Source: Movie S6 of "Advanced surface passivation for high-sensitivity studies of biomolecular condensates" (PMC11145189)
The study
The authors develop a glass coating made of the surfactant Pluronic F127 for work on condensates reconstituted from purified proteins, and use it for single-molecule imaging. No cells are present.

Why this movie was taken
It follows single polySIM molecules in droplets of two engineered multivalent proteins, polySUMO and polySIM (5 µM), held on coated glass by biotin-NeutrAvidin anchors. Only 0.1% of polySIM carries the dye Atto 647N. Imaging is by inclined-sheet (HILO) microscopy at 50 Hz (20 ms per frame); the first 100 frames were discarded so that molecules newly entering the droplets are followed. Blue appears to be the dye signal; magenta lines are computer-drawn tracks, which seem to build up over time. Only tracks classed as mobile (average velocity above 3 µm/s, at least 6 detections) are shown; a companion movie shows the immobile class. Single panel, with no printed clock or scale bar. The caption gives playback as ten times actual speed.

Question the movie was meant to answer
Where in the condensates are the tracks of mobile polySIM molecules found, and how do these molecules move?

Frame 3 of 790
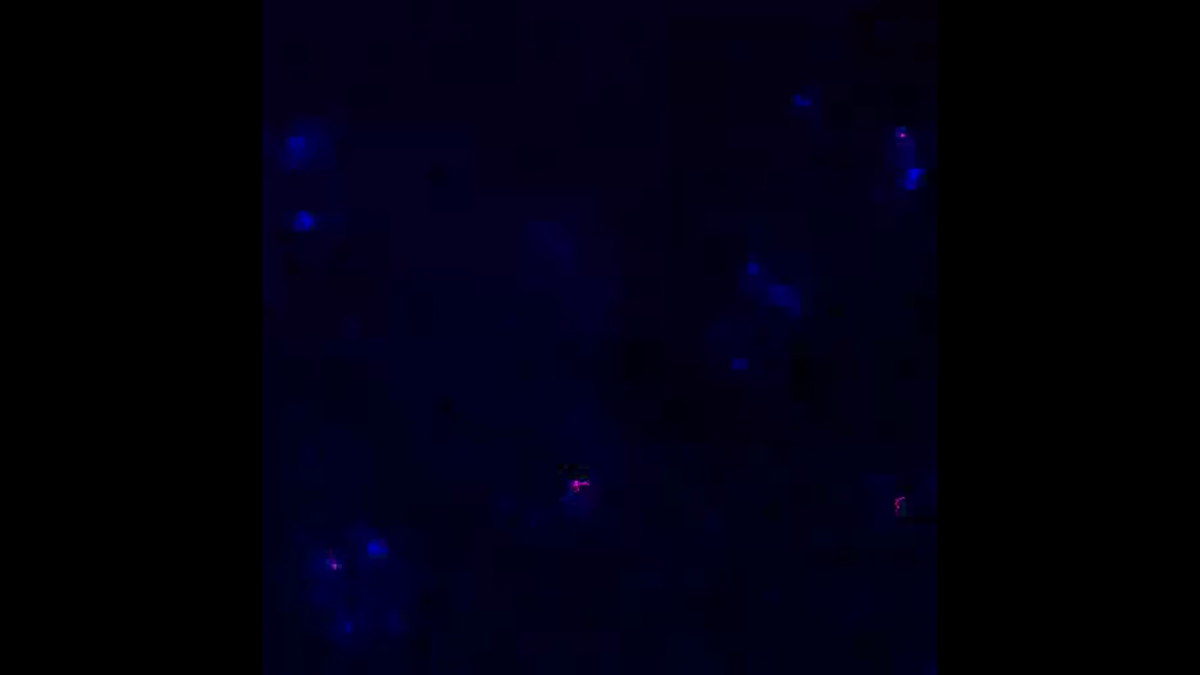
These droplets are a protein network held together by many weak bonds. PolySUMO carries repeated SUMO domains and polySIM repeated SUMO-interacting motifs. From other work, each SUMO-SIM contact is weak and short-lived, but many per chain crosslink the proteins into a dense phase that stays fluid as contacts break and reform. A polySIM molecule inside should therefore move by releasing some partners and binding others, more slowly than in the surrounding dilute solution. Biotin-NeutrAvidin anchors hold the droplets to the passivated glass, so motion within a droplet can be separated from drift of the whole droplet. The experiment asks where the faster polySIM molecules travel and along what paths.

With only one polySIM in a thousand labelled, most of the network is dark and droplet edges cannot be drawn yet. About a dozen Atto 647N spots, some within faint haze, lie in scattered groups, probably marking separate droplets. Four sites already carry mobile-class tracks, one little more than a dot. The longer ones are short, bent and folded back, as expected for random diffusion with frequent rebinding rather than directed transport. Most spots have no track, so their molecules may be less mobile, or were seen too briefly to qualify. It is too early to say whether tracks favour droplet interiors or edges.

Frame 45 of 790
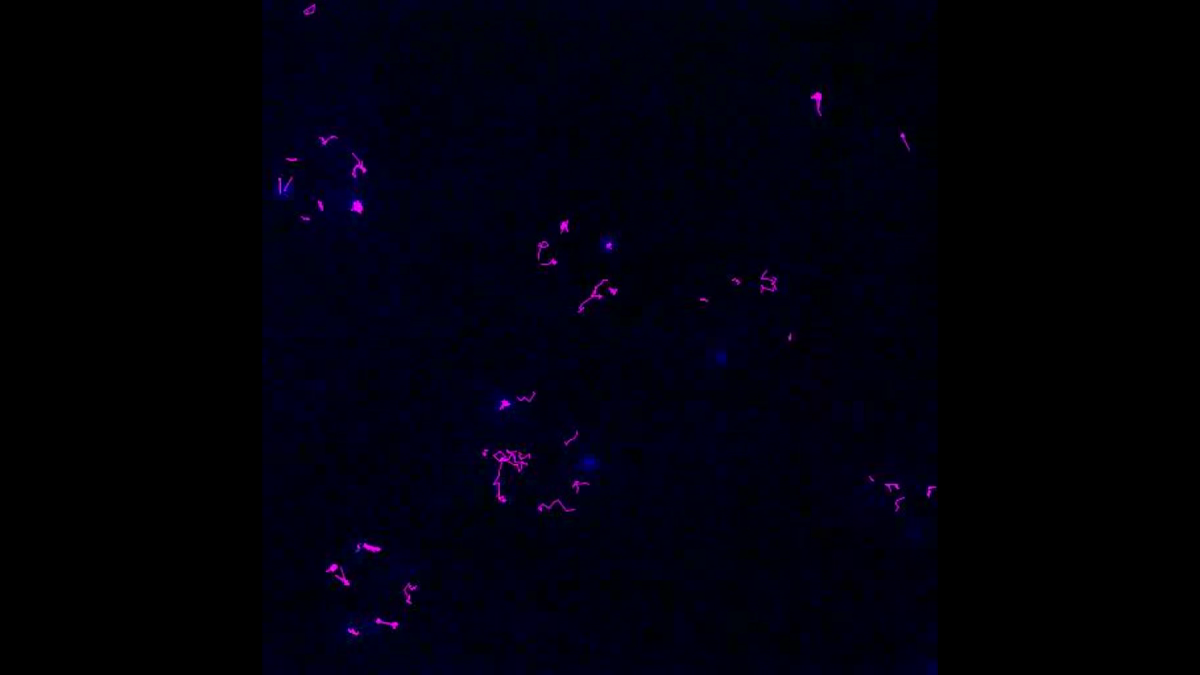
Mobile polySIM is turning up mainly around the rims of the droplets rather than throughout their interiors. As tracks accumulate, those in the upper-left and lower-left groups outline rough rings with nearly empty centres, and a larger, incomplete ring is forming near the middle. No separate droplet marker is shown, so these outlines are inferred from the tracks.

PolySIM molecules arriving from solution probably meet the droplet surface first, and may slide there while only some of their SIMs are bound. Because the earlier frames were discarded, fresh arrivals may be over-represented, so the interior need not lack polySIM.

Several paths run along the rim; others are compact tangles, and one in the lower-left ring joins two dense clusters by a short straight link, suggesting holding at one site, a hop, then recapture. A longer, branching set of paths at the middle ring reaches slightly inward, so the edge preference is not absolute.

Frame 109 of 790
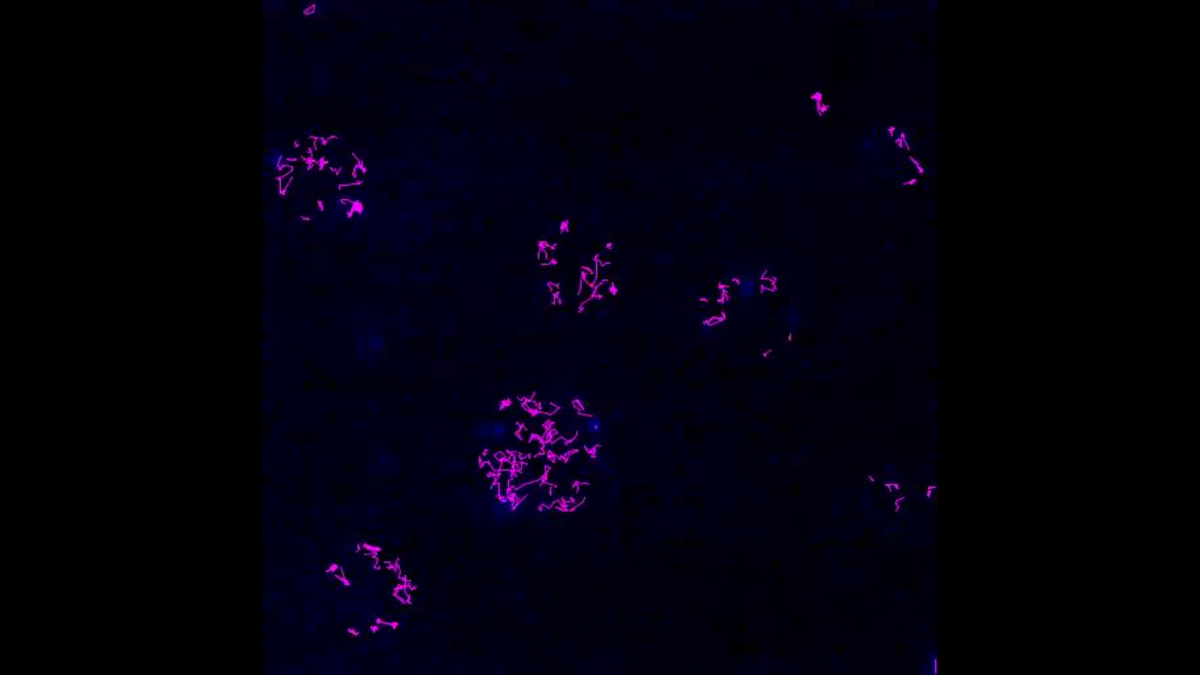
Mobile polySIM is now exploring the whole projected area of the largest droplet, below the centre of the field, so the rim preference I described does not hold for every droplet. Its lower-left part fills first, with one long, fairly straight path running inward, and tangled paths reach its middle by the end of the interval. Those molecules may be diffusing through the interior network, or along an upper or lower surface seen face-on; a two-dimensional projection cannot separate these.

The smaller droplets are mixed. The lower-left one gains paths mainly along one side and keeps an open centre, while the upper-left one and the one above the largest already gain paths inside their rings. Across the larger droplets, about half of the new paths lie in the inner half of the projected area, as expected if mobile molecules explore the droplets evenly, although numbers are small.

New paths stay within the same outlines, consistent with anchored droplets. One dye spot at left, outside these outlines, stays in place for several frames without gaining a mobile track, and the companion movie of the same field scores an immobile molecule there soon afterwards. That polySIM is therefore held, not free in solution, probably by a small condensate or a sticky patch.

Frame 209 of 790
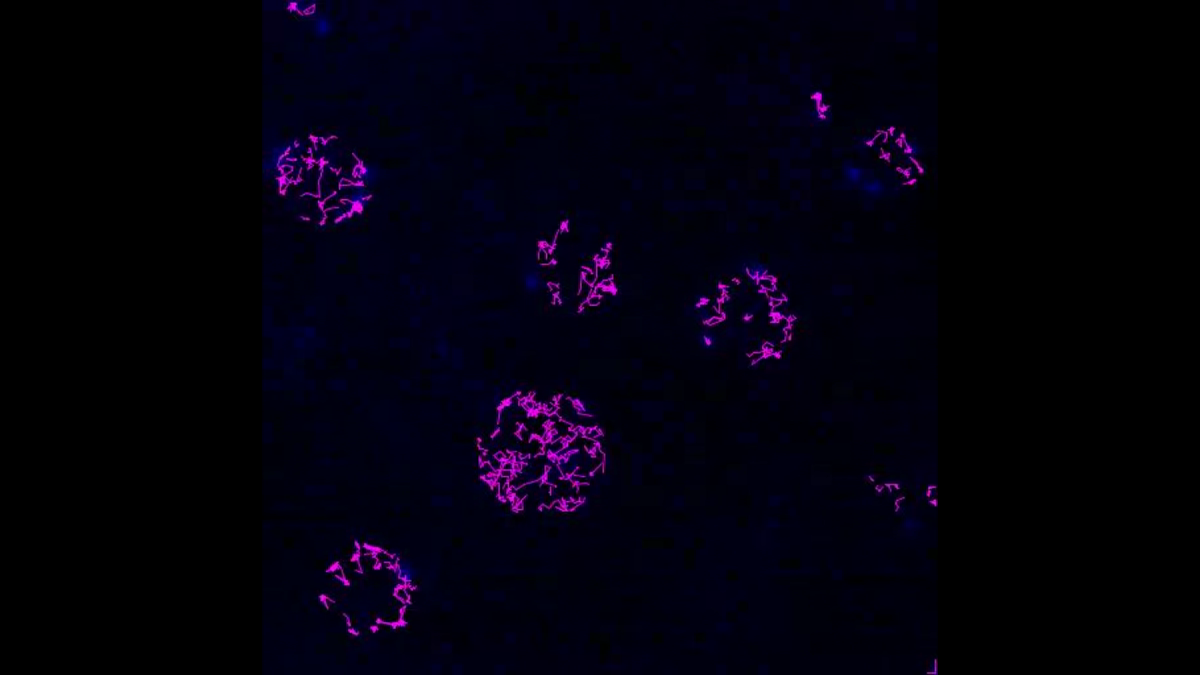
Mobile polySIM keeps building up at the rims of several droplets, through separate molecules arriving at different places. The droplet right of centre shows this best: paths first appear in patches, then its far side fills late in the interval, leaving a ring still open at the lower left, with one small, compact track near its middle. The lower-left droplet adds paths along its upper and left edges while its centre stays empty.

The rim is not where polySIM is freest, however. In the companion movie of the same field, the immobile class is confined to the edges far more strongly: about one in eight of its new tracks falls in the inner half of the projected area during this interval, against just over a third of the mobile ones. PolySIM at the edge is thus more often held than polySIM inside, which argues against loosely bound sliding on the surface. Tight binding on arrival could explain this; motion up or down the droplet's side, hidden in projection, could contribute.

In the upper-left droplet, a long path now crosses the formerly open centre, either through the network or over an upper or lower surface. The largest droplet completes more of its right rim early, then gains few paths, perhaps because fewer labelled molecules arrived or stayed visible long enough. All outlines stay put, so the paths reflect molecular motion rather than droplet drift.

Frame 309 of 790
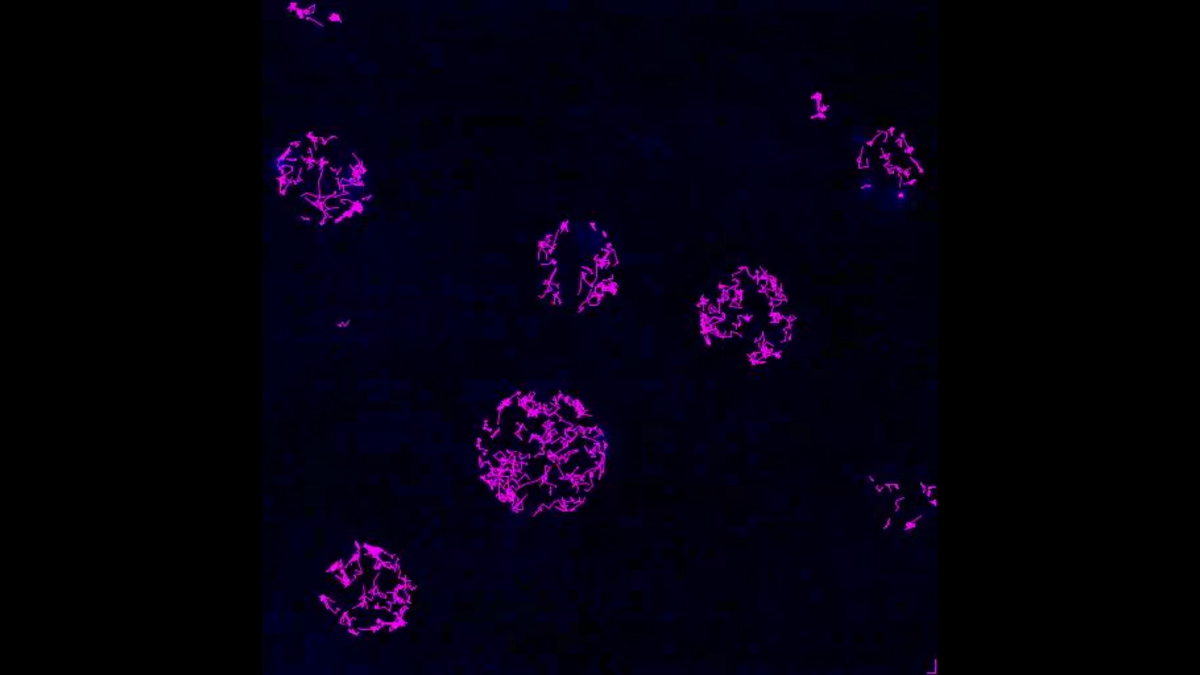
Mobile polySIM is now also reaching the middle of droplets that had looked like open rings, so the rim is not a boundary for mobile molecules. In the lower-left droplet a small interior path appears early, and late in the interval a branching set crosses the formerly empty centre. The droplet right of centre first gains a long path along its left rim, then paths reaching inward to its middle. These molecules may be moving through the network or over an upper or lower surface.

The droplet above the largest one is different: separate arrivals extend both sides and the centre stays open. The largest droplet gains little beyond its edges and dense lower left.

One short track appears away from any outlined droplet, at left, where dye spots had already come and gone since the start and immobile molecules were scored in the companion movie. Repeated capture at several points within one small area suggests a tiny condensate rather than one chance contact with the glass, though a sticky patch remains possible. Between such sites tracks are almost absent, as expected on well-passivated glass.

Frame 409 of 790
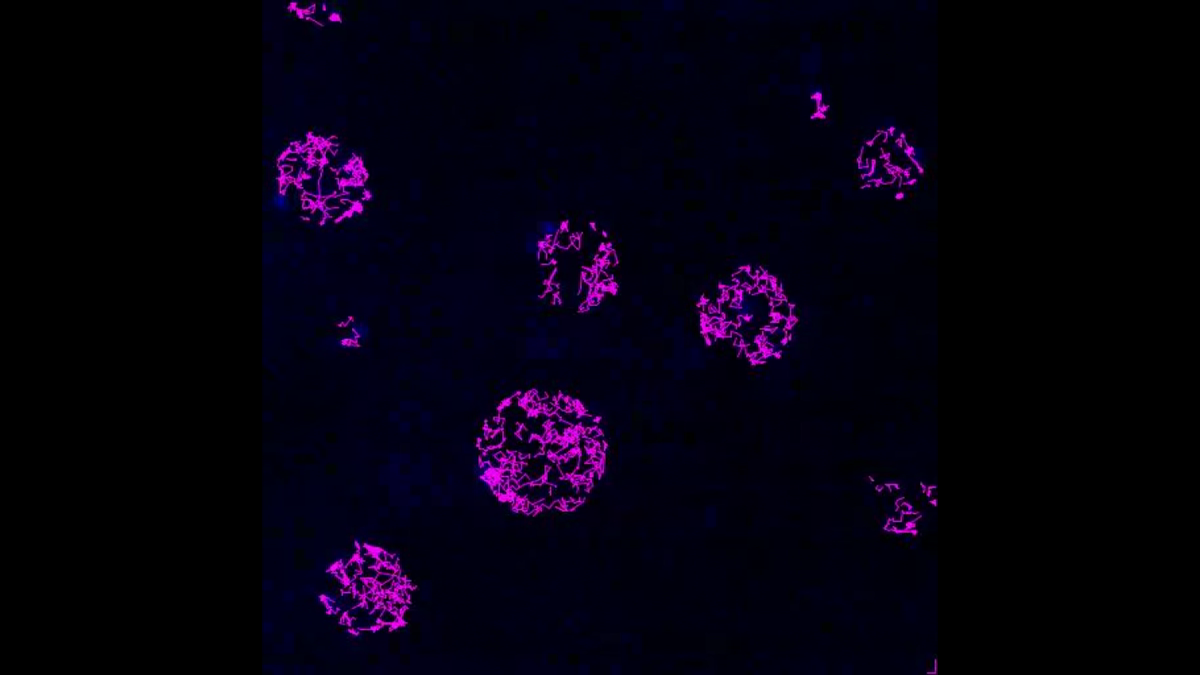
Mobile polySIM now adds more paths inside the droplets than at their rims: over half of the new ones lie in the inner half of the projected area. In the lower-left droplet, paths spread across its middle and right half in at least two steps, making its interior among the densest. In the largest droplet, a dense tangle forms right of centre midway, as if one or a few molecules kept moving among nearby SUMO partners. In the droplet above it, a looping path dips inward from the upper left and others thicken its right side, while its middle stays open. In the droplet right of centre, new paths fill the lower-left gap, leaving a nearly closed ring around the same small central track. Droplet height or HILO focus may contribute, since paths on a surface seen face-on would also project onto the middle.

The lone track at left now has neighbours: a second path appears beside it midway, then a compact tangle with a dye spot at the end. Tracks at several points strengthen the case for a small condensate, although sticky patches or one molecule tracked in pieces remain possible.

At the largest droplet's lower-left edge, a late addition to an already dense tangle suggests polySIM repeatedly rebinding nearby SUMO partners.

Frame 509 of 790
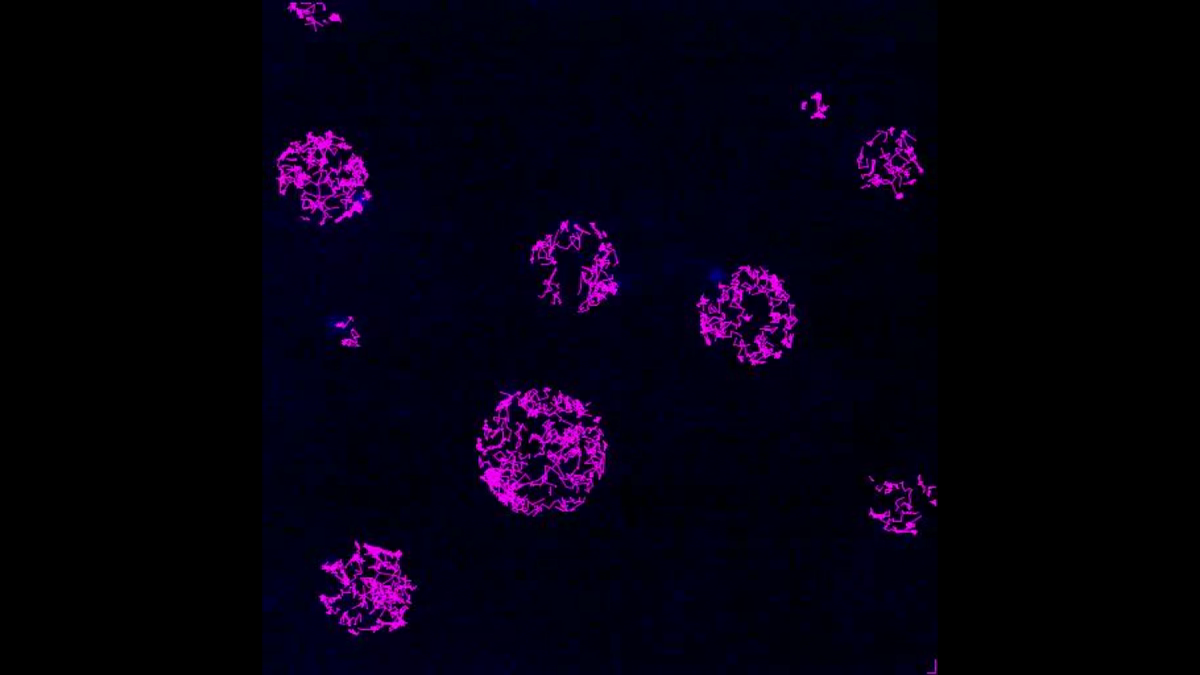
Mobile polySIM now covers most of the upper-left droplet's projected area: separate paths first fill its left interior and upper right, then its right-centre, around the long path that crossed earlier. As in the lower-left droplet, an open centre there partly reflected how few molecules had been sampled. Sampling alone may not explain the droplet above the largest one, whose centre stays open while paths are added at its left edge and upper rim.

Some molecules can be caught as they appear at an edge. In that same droplet, a dye spot at the left edge coincides with the start of a short path that then extends along that edge. The lower-right droplet likewise shows a spot at its left margin as new paths grow there. Both fit polySIM binding from solution and exploring nearby SUMO sites, although a molecule drifting into focus from elsewhere in the droplet would look the same.

At the isolated left site, another dye spot appears as its upper path extends slightly, and the small upper-right site gains a separate patch of track on its far side. Recurrent visits favour tiny condensates, though sticky patches remain possible.

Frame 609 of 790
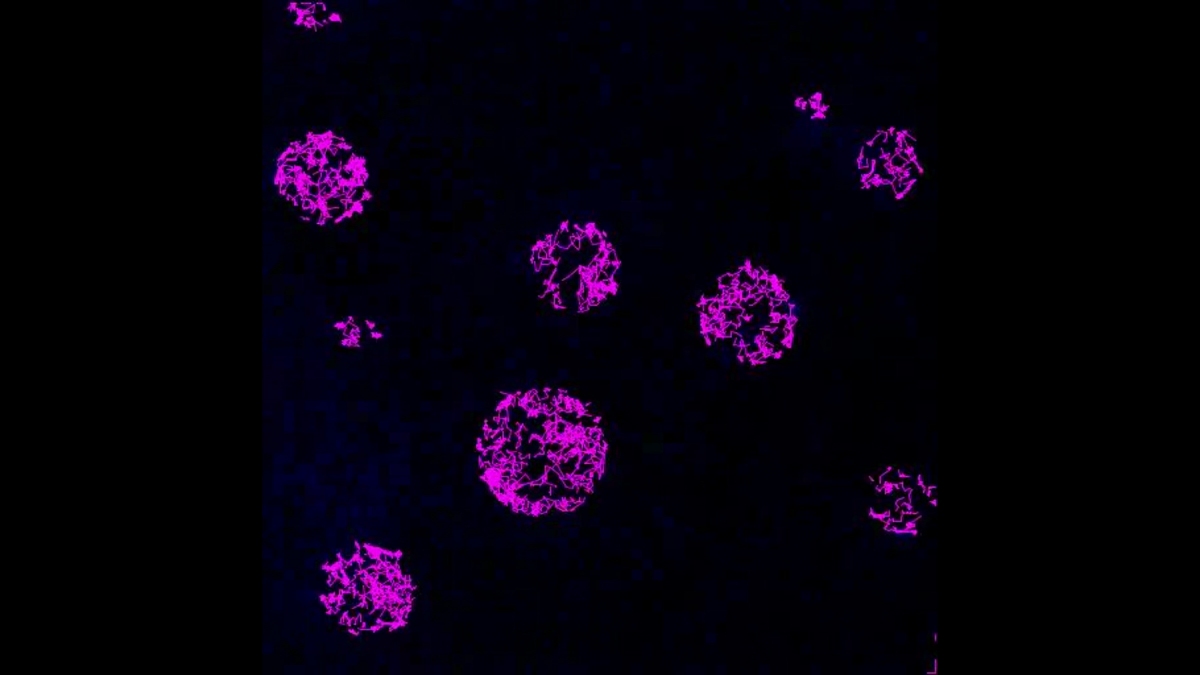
Continued sampling by mobile polySIM is now breaching the droplet that kept its centre open longest, the one above the largest. Early in the interval, a fairly straight path runs from its lower-right side into the middle. Later paths there are spread around: some extend the lower rim, where dye spots also appear, others the left edge, and others thicken the right-hand interior. About half of its new paths lie in the inner half of the projected area, so limited sampling explains more of that gap than I suggested. The droplet right of centre likewise fills its upper-left interior in steps but keeps a gap near its middle.

These gaps are features of individual droplets rather than a general edge preference of mobile polySIM. In the companion movie of this field, it is the immobile molecules that keep to the edges, with only about one in nine of their new tracks in the inner half. Some inward mobile paths may still lie on a surface seen face-on.

In the lower-right droplet, a dye spot accompanies new paths along the upper rim, again consistent with polySIM arriving at the edge.

At the isolated left site, a spot appears to one side, followed by two short tracks there. This wider spread argues against one sticky point and favours a small condensate, although several adhesive patches could look the same.

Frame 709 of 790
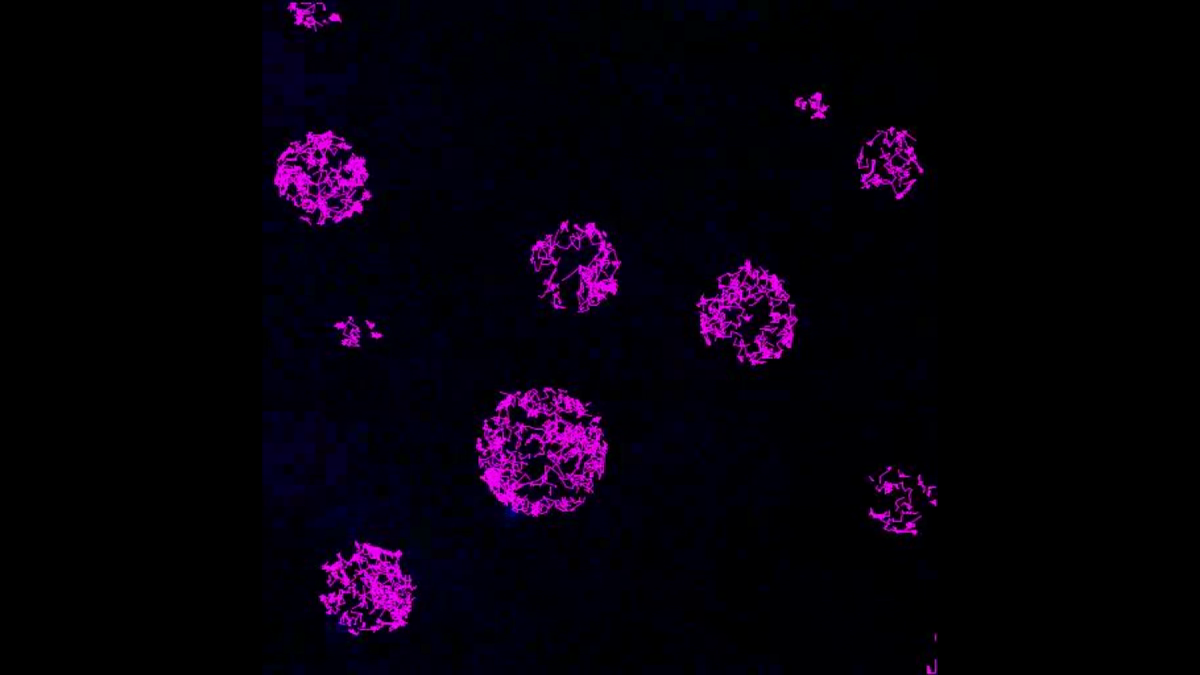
Mobile polySIM tracks are accumulating at only about a third of the preceding rate. Immobile tracks in the companion movie slow to about half at the same time, and the brief dye spots also become about half as frequent, so molecules are not simply switching from moving to bound: fewer labelled molecules are being detected at all. The background haze falls together with them, so dimmer illumination, a focus change or bleaching of the labelled pool fits better than chance.

The clearest addition comes early, in the largest droplet, where a fairly straight path crosses the upper-left interior, again either in the network or on a surface seen face-on. Smaller additions appear in the lower part of the upper-left droplet and near the top of the upper-right one.

Arrival does not always yield a mobile track. Dye spots left of centre in the largest droplet, and at the left and upper edges of the droplet above it, leave the mobile paths almost unchanged, and the companion movie scores new immobile tracks at those places. These polySIM molecules therefore stayed long enough to be tracked but hardly moved, as expected for chains holding several SUMO partners at once.

The isolated left site gains no mobile track, so its identity stays unresolved.

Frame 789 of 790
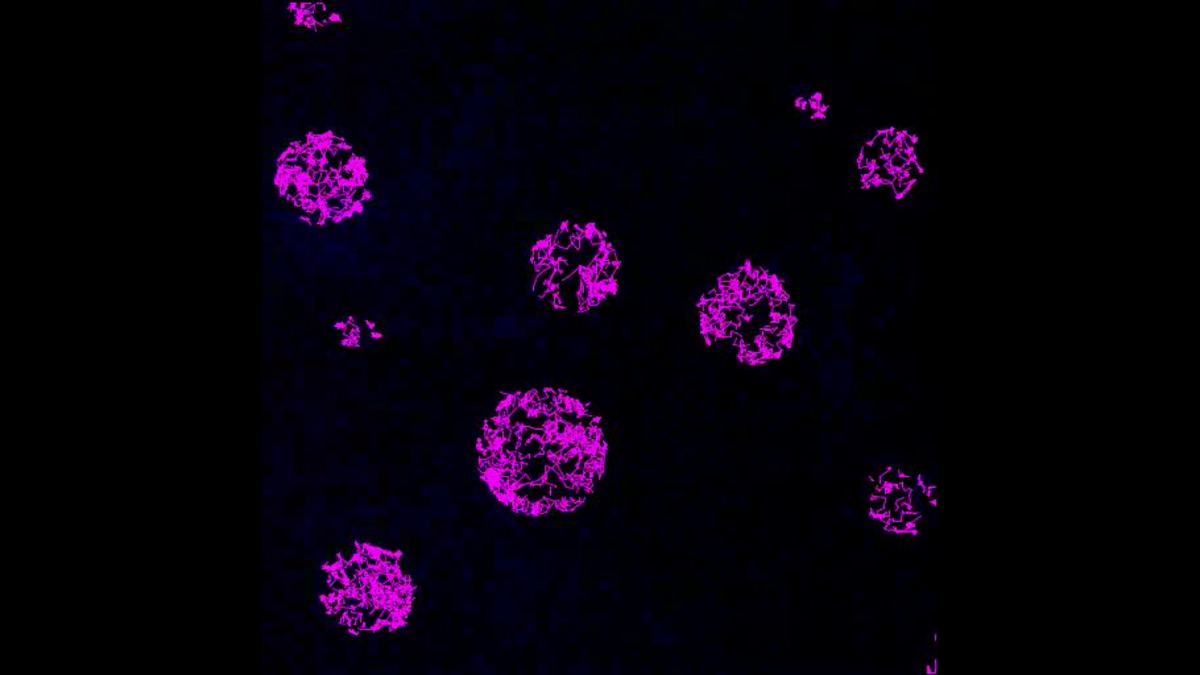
Labelled polySIM is still reaching the droplets, but mobile tracks remain sparse. The longest single addition appears after mid-interval in the droplet above the largest one: a path starts left of its centre as a dye spot shows at its left edge, then a gently curved stretch runs out to the lower-left rim, leaving the central gap open. Near the end, a burst of paths fills much of the remaining open area in the left half of the lower-left droplet. Smaller additions appear in the lower-right, upper-right and right-of-centre droplets. Dye spots remain about half as frequent as before the slowdown, with the haze still low, so a reduced supply of detectable labelled molecules remains the simplest explanation.

By the end, mobile polySIM has explored rims and projected interiors about equally: half of the area covered by tracks lies in the inner half of the larger droplets. In the companion movie of the same field, less than a fifth of the immobile coverage does, so the edge bias belongs to the held molecules. Individual gaps persist in two droplets. Bent, folded paths in all directions favour diffusion with repeated rebinding over directed flow, in line with molecules in other condensates that switch between confined and freely moving states (PMC10264073). The 3 µm/s cutoff means only about 60 nm per 20 ms exposure, so localisation error could inflate some apparent mobility. The stable outlines show that the anchored droplets stayed put.

